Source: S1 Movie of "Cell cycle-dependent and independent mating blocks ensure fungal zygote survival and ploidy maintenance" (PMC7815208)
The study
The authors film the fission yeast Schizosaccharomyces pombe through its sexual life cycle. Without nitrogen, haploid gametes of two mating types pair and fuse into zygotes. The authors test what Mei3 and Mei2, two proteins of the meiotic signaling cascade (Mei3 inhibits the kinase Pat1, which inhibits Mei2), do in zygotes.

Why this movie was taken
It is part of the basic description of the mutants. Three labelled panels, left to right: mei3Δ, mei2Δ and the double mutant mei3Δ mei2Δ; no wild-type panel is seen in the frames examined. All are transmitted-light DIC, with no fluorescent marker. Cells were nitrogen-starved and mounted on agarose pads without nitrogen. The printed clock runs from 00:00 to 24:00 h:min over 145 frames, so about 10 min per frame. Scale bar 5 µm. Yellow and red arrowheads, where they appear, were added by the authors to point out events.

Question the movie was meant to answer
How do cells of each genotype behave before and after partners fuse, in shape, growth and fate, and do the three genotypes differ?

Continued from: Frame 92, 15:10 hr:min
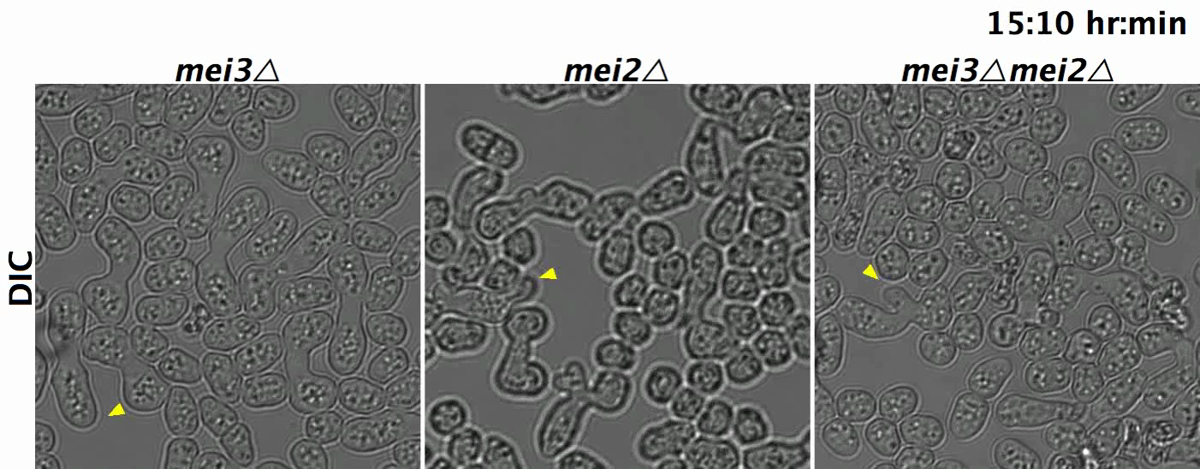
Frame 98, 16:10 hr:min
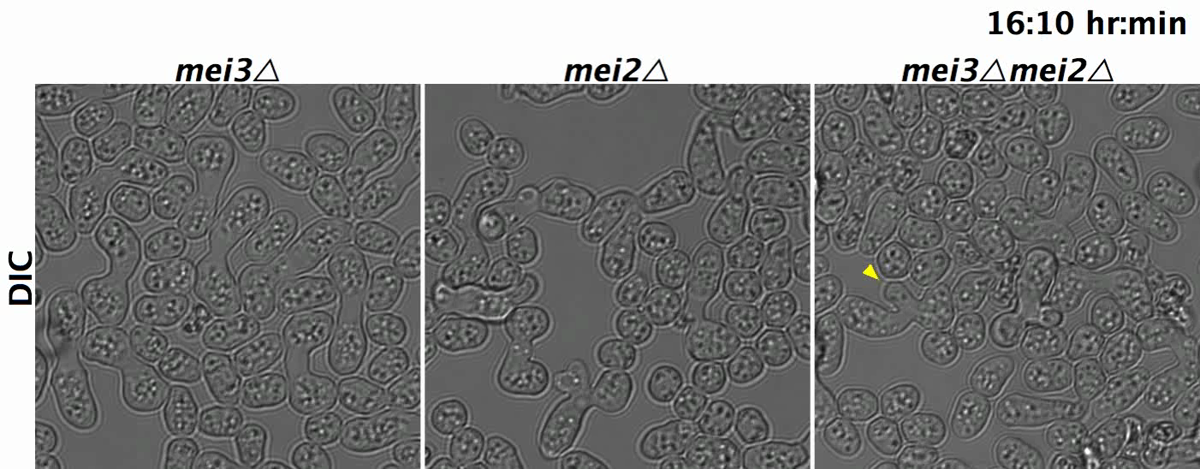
Intact zygotes of all three genotypes remain undifferentiated, and growth has nearly stalled over this hour. With focus restored, the mei2Δ finger keeps its lobed end and granules, with no septum visible at its base, so the new extension still appears to be open zygote cytoplasm. The edge zygote's second finger still curves around its neighbour, and the double-mutant hook stays narrow and curled without clear lengthening. Tip growth is probably now limited by dwindling wall precursors or weakened polarity. The mei3Δ end arrowed until 15:40 advances by no more than a few tenths of a micrometre.

One small mei2Δ cell completes division: its two halves, still in line at 15:20, pivot apart by 15:30, as expected when the septum is digested and turgor pushes the daughters apart. Starved cells thus still finish cycles very late.

The third mei2Δ zygote, with the bump at its junction, changes at its far lobe: from 15:20 a round, increasingly bright-edged body stands out within the lobe's outline, with a few granules left between it and the neck. The lobe may be rounding up, tilting or being partitioned; DIC cannot decide. The edge zygote keeps the bright rim it has had since about 12:00. No spores are visible.

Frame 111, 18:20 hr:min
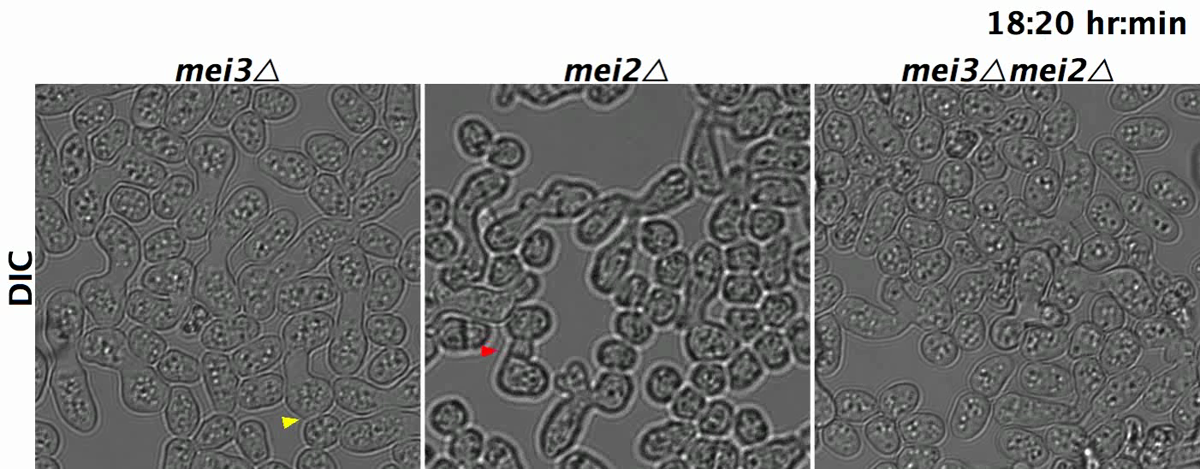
A second zygote lacking Mei2 divides instead of sporulating. The dumbbell-shaped mei2Δ zygote, which had made no outgrowth, still has an open neck at 16:50. By 17:20 a faint line crosses the neck at the red arrowhead, and by 18:00 it is a clear transverse partition. The line forms hours after the lobes joined, which favours a new septum over leftover mating walls. Probably the zygote has re-entered the mitotic cycle, with an actomyosin ring guiding septum synthesis, because meiosis is blocked without Mei2. DIC cannot show whether the nuclei fused or divided, and the halves have not separated.

Beside it, a short rod gains a septum by 16:20, so late divisions also continue outside zygotes. Mating continues too: two more mei2Δ pairs widen granule-poor bridges by about 17:00, and two side-by-side mei3Δ cells begin to bridge by 18:20. The mei2Δ finger stays intact and little changed.

In mei3Δ, a zygote's lower end is arrowed from 17:10, but growth there is too slight to confirm. In the first arrowed double-mutant zygote, the neck outgrowth becomes a bright-edged ring, as if it were growing toward or away from the viewer. No spores are visible.

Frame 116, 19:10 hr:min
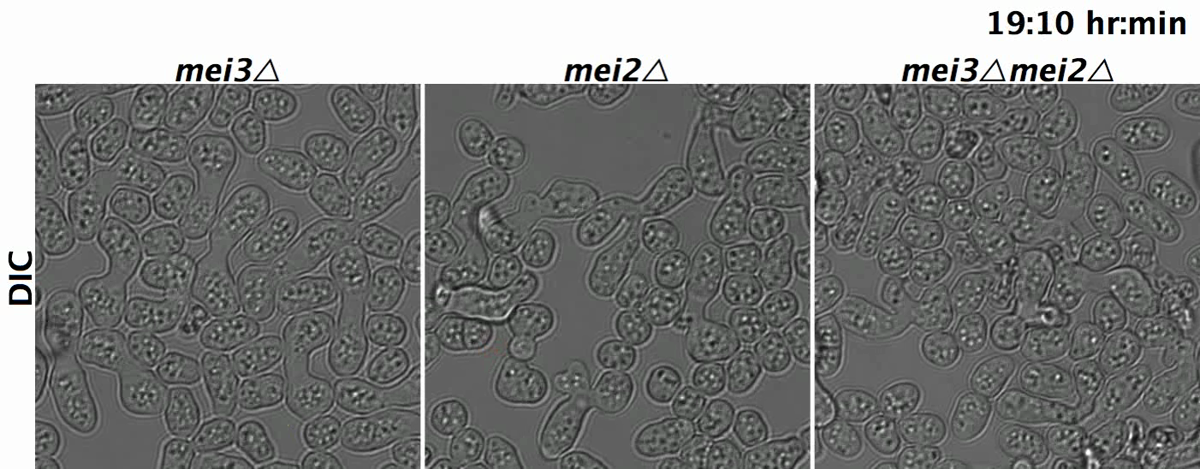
The mei2Δ zygote that built a septum now carries division through to separation. Between 18:20 and 18:30 the partitioned neck rounds into a clear, swollen end on the upper lobe, pinched from the lower lobe, which gains its own smooth end; a cleft between them persists to 19:10. This step takes ten minutes at most, against about an hour with the partition visible. Probably glucanases digest the septum's middle layer and turgor then bulges the freed walls outward, as in ordinary fission. That strengthens the case for true septation and repeats what the curved mei2Δ zygote did six hours earlier: in both, a granule-poor neck stays with one lobe. The rounded neck also narrows toward the upper lobe, so a second septum there is possible but unresolved, and DIC cannot show how the nuclei were shared.

The neighbouring rod remains septated but unseparated. In mei3Δ, the arrowed zygote's lower end draws out into a blunt point beside its neighbour, suggesting slow growth there, and two pairs of cells broaden their necks, so gametes still mate nearly a day into starvation. The mei2Δ finger and double-mutant hook hardly change, and no spores are visible.

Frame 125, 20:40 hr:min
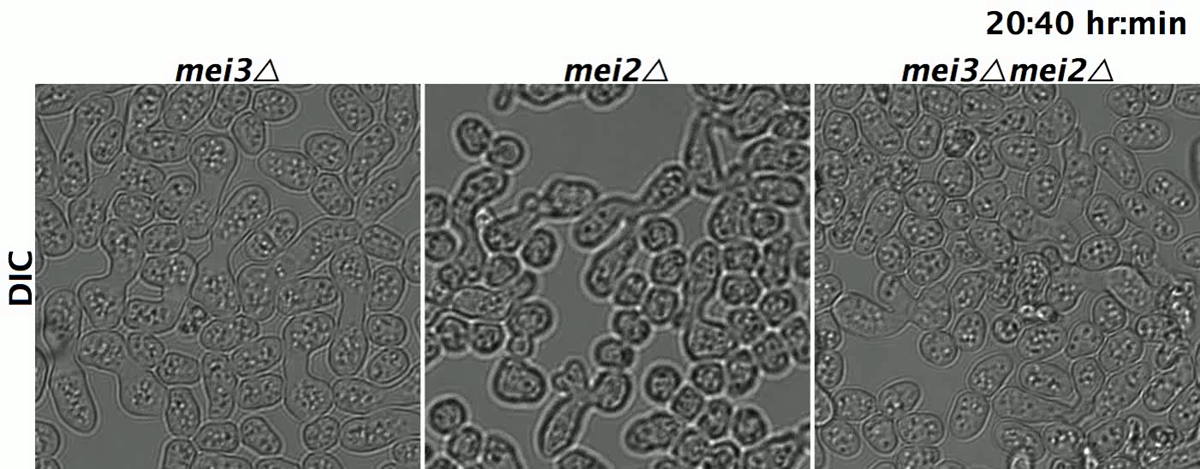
A double-mutant zygote that kept growing after fusion now lyses. The first arrowed zygote, with a bright, round outgrowth on its neck, is smooth at 19:30; by 19:40 its large lobe is coarse and the outgrowth has collapsed with it. Both parts fail together, as expected if they shared one cytoplasm. Probably the wall gave way at the growing or digesting site, though DIC does not show where. A pale projection at the field's edge also turns coarse by 20:30, so more cells may be dying.

The mei2Δ rod that had carried a septum since about 16:20 finally divides: still a single partitioned rod at 19:10, it has two rounded daughters with a cleft between them by 19:30. A septum that waits about three hours and then parts within 20 minutes suggests that digestion of its middle layer is the slow step in starved cells.

The divided mei2Δ zygote does not progress further. Its rounded, granule-poor neck stays attached to the upper lobe through a tight waist. The lobed finger also keeps its form; the heavy mei2Δ outlines at 20:40 are defocus.

In mei3Δ, one late pair now shares a broad neck and another is opening one. No spores are visible.

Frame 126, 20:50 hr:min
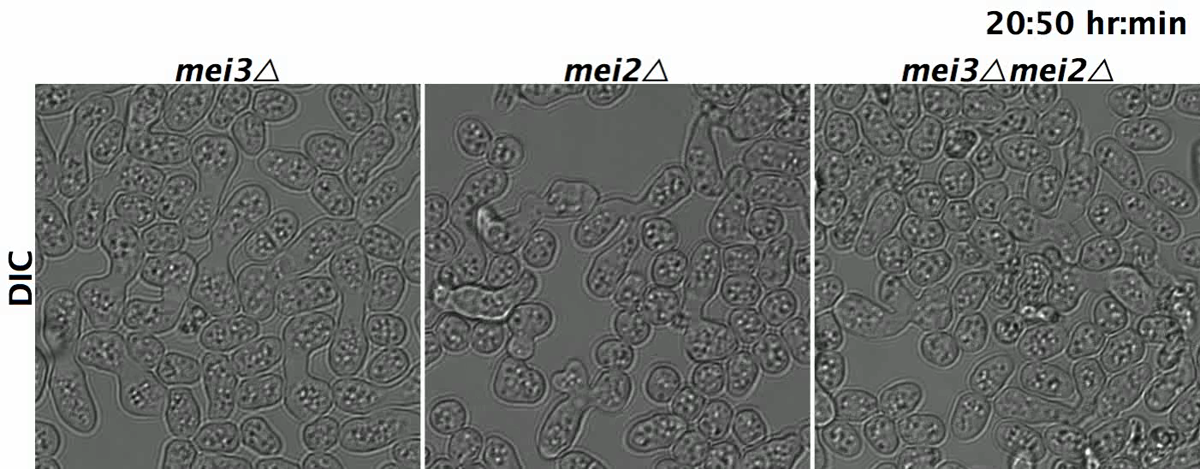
Zygotes without Mei2 make no clear new growth or division step in these ten minutes, but restored focus confirms that several persist in a joined, undifferentiated state. The finger still carries its lobed end with granules inside and runs into the granule-poor fusion neck with no septum visible. Other mei2Δ zygotes also keep smooth, apparently open necks between granular lobes. Septation is therefore not shared by all zygotes of this genotype, and their regrowth and division are not synchronised. In the zygote that divided at 18:30, the rounded neck still hangs from the upper lobe through a tight waist, separate from the lower lobe; a second septum there remains unproven.

In mei3Δ, an unfused rod lying between zygotes carries a clear septum, and one more pair of cells now shares an open neck, so mating and leftover divisions go on side by side in a field whose zygotes show no septum. That contrast fits zygotes held before division while gametes can still finish a cycle, although one field cannot prove it.

In the double mutant, the coarse remnants near the lower edge were already there earlier, so no new collapse is seen. The hook hardly changes, and no spores are visible.

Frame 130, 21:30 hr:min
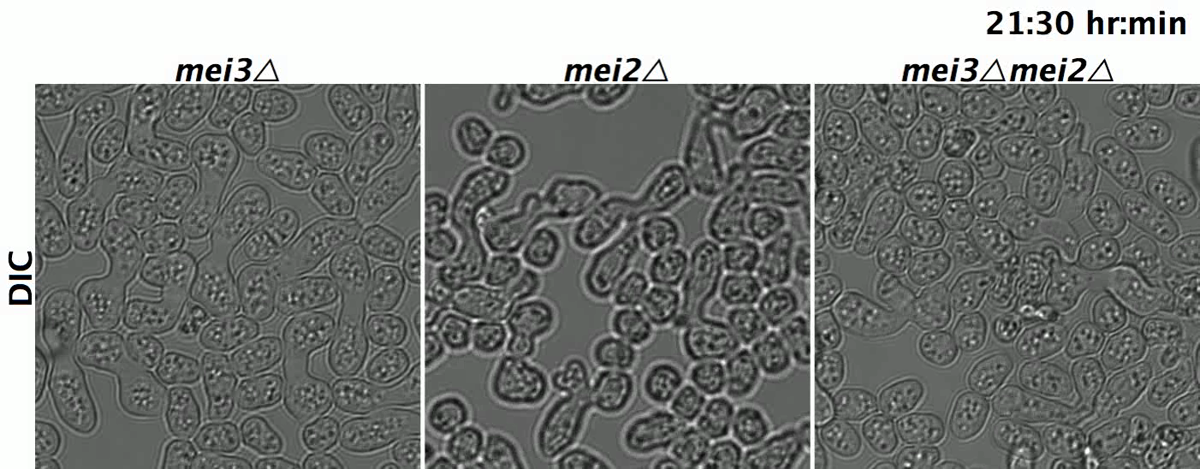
Zygotes of mei3Δ and mei2Δ stay joined or arrested as before, with no new outgrowth or septum I can confirm over these 40 minutes. Until focus is lost in mei2Δ at 21:20, the finger keeps its lobed, granule-containing end and the divided zygote keeps its rounded neck on the upper lobe. The closed-looking ring that the neck then shows cannot be read as a second septum. Growth has probably stalled as starved cells run short of wall precursors, though slow extension could escape detection. The bright edges of the mei2Δ edge zygote fade with that same focal shift while its body and curved finger persist, so tilt or height probably explains them.

In the double mutant, the base of the hook changes: from about 21:20 a pale, rounded contour appears between the hook and the zygote's rounder lobe, where the neck had looked open. It could be a new bulge growing along the line of sight or a partition of the hook.

Near the field's edge, the sharply outlined necked pair gains a longer end between 21:10 and 21:20, as the coarse remnant beside it shifts away. Ten minutes is too short for that much wall growth, so a hidden end was probably uncovered; the lobe stays granular and intact. No spores are visible.

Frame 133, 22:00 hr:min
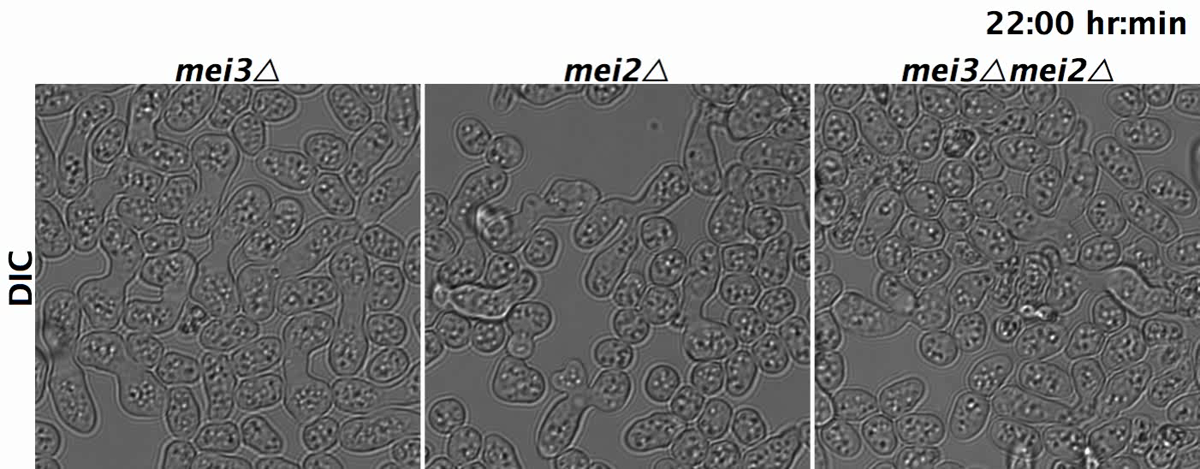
Zygotes lacking Mei2 alone still neither sporulate nor visibly extend, but restored focus shows more of their internal state. In the finger-bearing zygote, a smooth, granule-free disc lies in the shared neck, as it has in sharp views since about 09:30. It is probably a nucleus, fused or not, which would fit a single cytoplasm still open between both lobes and the finger, though DIC cannot identify it. In the divided zygote, the rounded neck on the upper lobe holds a paler body beyond its tight waist. If that is a nucleus, the neck could be a separate small cell, yet I cannot confirm a second septum. The edge zygote's bright borders return with focus while its curved finger persists, again pointing to tilt or height.

In the double mutant, the rounded contour at the base of the hook grows brighter on one side by 22:00, while granules stay in the hook's tip. The necked pair near the field's edge keeps its longer, granular end, so it is alive or at least not collapsed.

Mei3Δ zygotes keep their granule-poor necks, with no septum apparent. The unfused mei3Δ rod that carried a septum at 20:50 has parted into two rounded cells, completing another late division.

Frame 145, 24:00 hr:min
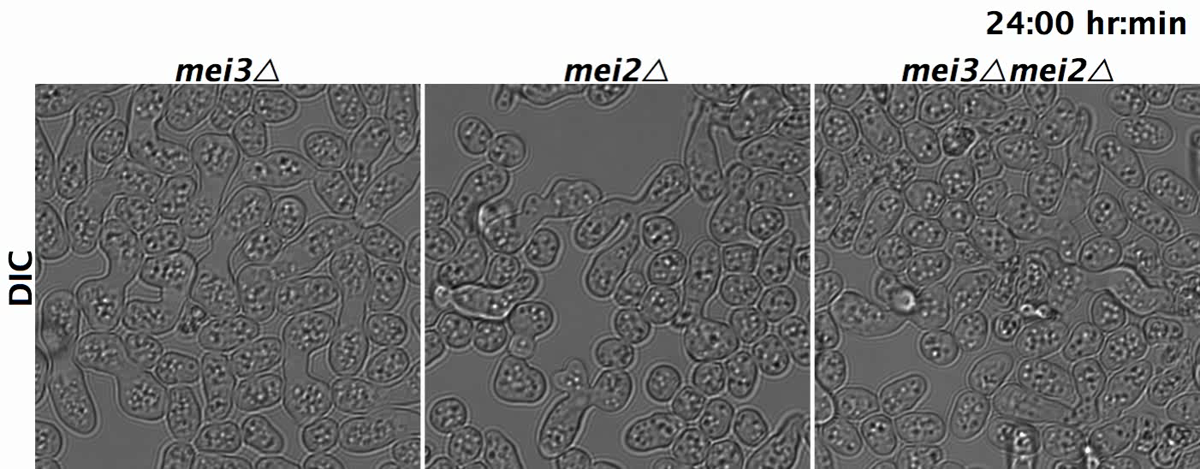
Zygotes of all three genotypes end the 24 hours without forming recognisable spores, as expected if Mei2-driven meiosis is restrained in mei3Δ and impossible without Mei2. Surviving zygotes grow very little. The mei2Δ finger and the edge zygote's curved finger persist without clear extension, and the divided zygote keeps its rounded neck. In another mei2Δ zygote, granules spread further along the formerly clear neck, probably because the cytoplasm still moves, though continuity across its lower junction is uncertain.

In the double mutant, the pale, rounded contour at the base of the hook becomes a bright, sharply bounded ring by about 22:40 and stays so. It resembles the ring-like neck outgrowth that another double-mutant zygote carried for hours before lysing, so it is probably a second bulge seen end-on; rounding up or early collapse could also explain it. It is not evidence of a spore.

Overall, fusion needs neither protein. Afterwards, mei2Δ zygotes regrow and two of them divided; double-mutant zygotes regrow and several lysed, with no division seen; mei3Δ zygotes mostly hold their shape apart from slow growth at lobe ends, with no division or lysis apparent. Crowding and few examples prevent a firm ranking.

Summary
Starved haploid fission yeast gametes court, grow toward each other, dissolve the wall between them and fuse. Normally, Mei3 then inhibits Pat1, freeing Mei2 to drive meiosis. All three strains begin as similar short, granular gametes. Pairs of mei3Δ cells join from about 01:10 to 01:40, double-mutant pairs by 03:10 and mei2Δ pairs clearly by about 04:40. New pairs still join late, around 17:00 in mei2Δ and up to 20:50 in mei3Δ, while some unfused cells complete leftover divisions.

Zygotes then grow again. In mei2Δ, a bulge at one neck by 07:00 becomes a lobed finger, and another zygote grows a second finger 3–4 µm long by 14:00. A double-mutant zygote makes a neck projection from 12:40 that hooks by 14:00. In mei3Δ, growth is slow and broad, about 1 µm at one lobe end between 04:30 and 08:50. Two mei2Δ zygotes form a septum across the neck and separate, at 12:20 and at 18:30. Several joined double-mutant pairs abruptly collapse, at 07:50, 09:10, 13:20, 14:40 and 19:40. No recognisable spores appear by 24:00.

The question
Before fusion, all genotypes look alike and pair, so neither protein is required for courtship or, apparently, fusion; DIC cannot prove cytoplasmic mixing. Afterwards, no genotype sporulates, whereas wild-type zygotes in a companion movie of the same study hold round spores by about 16:20. Regrowth is clear in mei2Δ (07:00, 14:00) and the double mutant (14:00) and slow in mei3Δ (05:10 to 08:50, 19:10). Zygote division is seen only in mei2Δ (12:20, 18:30), and zygote lysis only in the double mutant. The double mutant therefore does not simply copy mei2Δ in this field, which suggests that Mei3 does something in zygotes that does not need Mei2, such as helping them leave G1. The companion movie described as showing division rings in mei2Δ zygotes, but not in the other two mutants, agrees. This movie alone is weak proof: examples are few, clusters crowded, and wild type is absent.

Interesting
1. Two mei2Δ zygotes septated hours after joining, then separated within ten minutes, in each case with a granule-poor neck left on one lobe. They may have returned to mitosis, perhaps as diploids, or partitioned unfused nuclei. I am confident of the divisions but not of their nuclear basis. Histone and spindle-pole markers, with DNA measurements, would test this.

2. Outgrowths formed at fusion necks and at old lobe ends; one mei2Δ finger became lobed and the double-mutant hook curved. The polarity site may persist after fusion, then wander without a partner. The shapes are clear, the mechanism a guess. A Cdc42-GTP reporter, Fus1 and pheromone receptors, tagged and watched with and without nearby partners, would distinguish a mating site from ordinary tip growth.

3. At least five joined double-mutant pairs burst, two of them after carrying a new swelling or outgrowth (14:40, 19:40) and one together with a third cell at its neck (09:10). In gametes, a poorly focused Fus1 structure causes lysis during attempted fusion (PMC9671092), so a zygote still trying to mate may digest its wall where no partner waits. I am fairly sure these were zygotes and that they died, but the cause is a guess. Removing Fus1 only after fusion, or adding osmotic support, should rescue them if so; many fields with wild type would test genotype dependence.

